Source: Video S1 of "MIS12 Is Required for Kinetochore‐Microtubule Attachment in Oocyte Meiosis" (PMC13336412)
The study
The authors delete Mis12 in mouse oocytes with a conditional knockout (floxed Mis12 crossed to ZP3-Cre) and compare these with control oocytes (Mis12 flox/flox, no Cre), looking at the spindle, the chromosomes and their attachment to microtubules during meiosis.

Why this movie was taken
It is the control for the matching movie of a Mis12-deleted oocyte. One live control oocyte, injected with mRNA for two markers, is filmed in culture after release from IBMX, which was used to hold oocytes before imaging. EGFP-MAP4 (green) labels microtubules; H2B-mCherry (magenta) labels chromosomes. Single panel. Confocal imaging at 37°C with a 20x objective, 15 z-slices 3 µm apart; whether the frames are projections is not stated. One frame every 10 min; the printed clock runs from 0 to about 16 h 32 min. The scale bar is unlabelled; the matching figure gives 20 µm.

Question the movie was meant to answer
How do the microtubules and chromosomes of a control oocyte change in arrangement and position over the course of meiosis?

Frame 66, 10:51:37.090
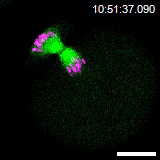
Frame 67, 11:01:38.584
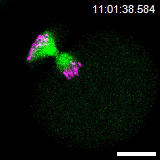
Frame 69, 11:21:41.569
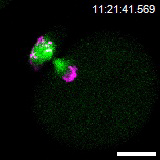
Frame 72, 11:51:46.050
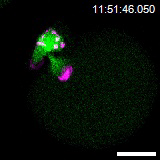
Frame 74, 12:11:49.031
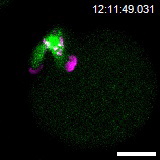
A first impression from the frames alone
The polar body keeps a dense microtubule array with condensed chromosomes while its sister oocyte is microtubule-poor. MAP4 fades on the oocyte side to a haze and its chromosomes form one unresolved mass. In the polar body MAP4 stays bright, with distinct chromosomes arranged around it. Known biology would predict a shared drop in CDK1 activity at anaphase. Inference: the compartments may become biochemically separate early, with different CDK1/phosphatase activity or tubulin and MAP4 concentration in a small volume. Concentration in the small cell is the main alternative.

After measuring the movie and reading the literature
Polar body chromosomes often spread before the egg's
In five of six filmed mouse egg cells, the chromosomes in the polar body spread apart about 40 to 120 minutes before those left in the egg, while one egg cell showed the reverse; the cause was not tested.

What could not be tested comes first. The proposed cause, different CDK1 or phosphatase activity in two early-separated cells, needs an activity sensor, an exchange assay and total MAP4 per cell. None exists in these movies, so the interpretation stays undecided.

What is seen: after the main oocyte divides, the polar body array stays bright while the egg-side array fades. Both are equal at frame 66; the integrated ratio then rises from 1.35 to 4.0 by frame 72, with the polar body saturated. Egg chromosomes draw into one lump (radius 6.6 to 4.9 px) while polar body chromosomes spread (7.3 to 10.6 px). The egg side is not empty of microtubule marker, and no difference in condensation is shown.

The chromosome order is the sturdier part: polar body first in 5 of 6 oocytes, by about 40 to 120 min read by eye. Both controls opened show it; VideoS4 reverses it. In VideoS6 no single lump formed in the polar body at the frames viewed, 41-53. MAP4 is less regular: a clear, sustained excess in 3 of 6 (main, S6, S8), small or transient in S5 and S9, and below 1 by integrated signal in S4, though S4's brightest pixels still favour the polar body (1.20). The ranking of MAP4 share with lead (Spearman 0.94) is post hoc, from six oocytes of mixed genotype.

Evidence on separation is split. In 2 of 6 (S6, S8) MAP4 is already unequal before the halves part; in the other 4 it is not. Free MAP4 concentration finds no support where polar body cytoplasm is visible, but that measurement is biased low. Folding of the array in a cramped cell may contribute, and the polar body moves in depth.

The source passages and supplement read do not mention the pattern. Its figures, including 2A, could not be opened, so stills may show it. The nearest paper, PMC10654508, reports an egg/polar-body difference in midzone shape that symmetric division abolishes, but finds more EB3-marked microtubules on the egg side, opposite to the MAP4 result here. What remains as possibly new is the chromosome order, within these six oocytes; searches covered openly licensed titles and abstracts only.

A deciding test: a CDK1 sensor with H2B, in full-depth unsaturated stacks, in oocytes dividing normally and forced to divide symmetrically.

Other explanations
1) Early biochemical separation with different CDK1/phosphatase activity, the first reader's idea (about 15%): untested. In S6 and S8 (2 of 6) the MAP4 difference exists while the halves are still broadly joined (202 vs 130 at S6 frame 41; 241 vs 159 at S8 frame 46), which separation cannot explain. But in 4 of 6 it does not: main frame 65 163 vs 176, S5 frame 67 174 vs 182, S9 frame 57 147 vs 137, S4 frame 48 86 vs 107. Those are compatible with a change after furrowing. PMC10654508 infers abscission only after the MII spindle, though its midbody cap bounds nascent translation earlier.

2) Geometry: folding or turning of the PB array in a cramped cell spreads chromosomes and stacks microtubules in projection (about 20%). The PB array turns parallel to the egg surface in S8, S9 and S5. It would not explain packing in the egg.

3) Free MAP4 concentration in a small cell (about 10%): the ring 2-4 px outside the PB array reads 20-29 in S8 and 28-45 in S6, against 28-36 and 34-50 around the oocyte spindle. PB rings include outside pixels and are biased low, so this does not exclude the rival; the proposed normalisation to total MAP4 cannot be done.

4) Depth or saturation (about 10% for MAP4, under 5% for chromosome order): projection is not stated and the PB leaves focus, but order repeats in 5 oocytes.

5) Mis12 loss as the sole cause: rejected, since both controls opened (main, S5) show the order. A genotype effect on S4 is possible.

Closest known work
PMC10654508 (opened, passages) is nearest. Same: in mouse telophase I the midzone microtubules differ between egg side (ball) and PB side (socket), and the shape difference is lost when division is made symmetric. Different: EB3-marked microtubules were more abundant on the egg side near the midbody, opposite to the MAP4 amount here, and that counts against a general 'PB has more microtubules' claim. Left as new: the order in which chromosomes spread in the two cells (5 of 6 oocytes), which the passages read do not describe.
PMC6168559 (opened, passages): Cdk1 inactivation drives post-anaphase spindle migration and protrusion; no comparison of Cdk1 in the two daughters in those passages.
Not opened, abstract openings only: PMC7341875, PMC8370769, PMC4418673, PMC3179692.

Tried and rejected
Straight-line partition after frame 72 in the main movie (overlap; numbers not used). Central ooplasm boxes in S8 and S9 (contain spindle; replaced by rings). Total H2B as condensation (PB moves in z). Bleaching (ooplasm stable). A universal rule (S4 reverses: PB stays one lump at frames 50-57 while egg chromosomes spread from 55). Closure as the start of the MAP4 difference in every cell (fails in S6 and S8), and an earlier start in every cell (fails in the other 4).

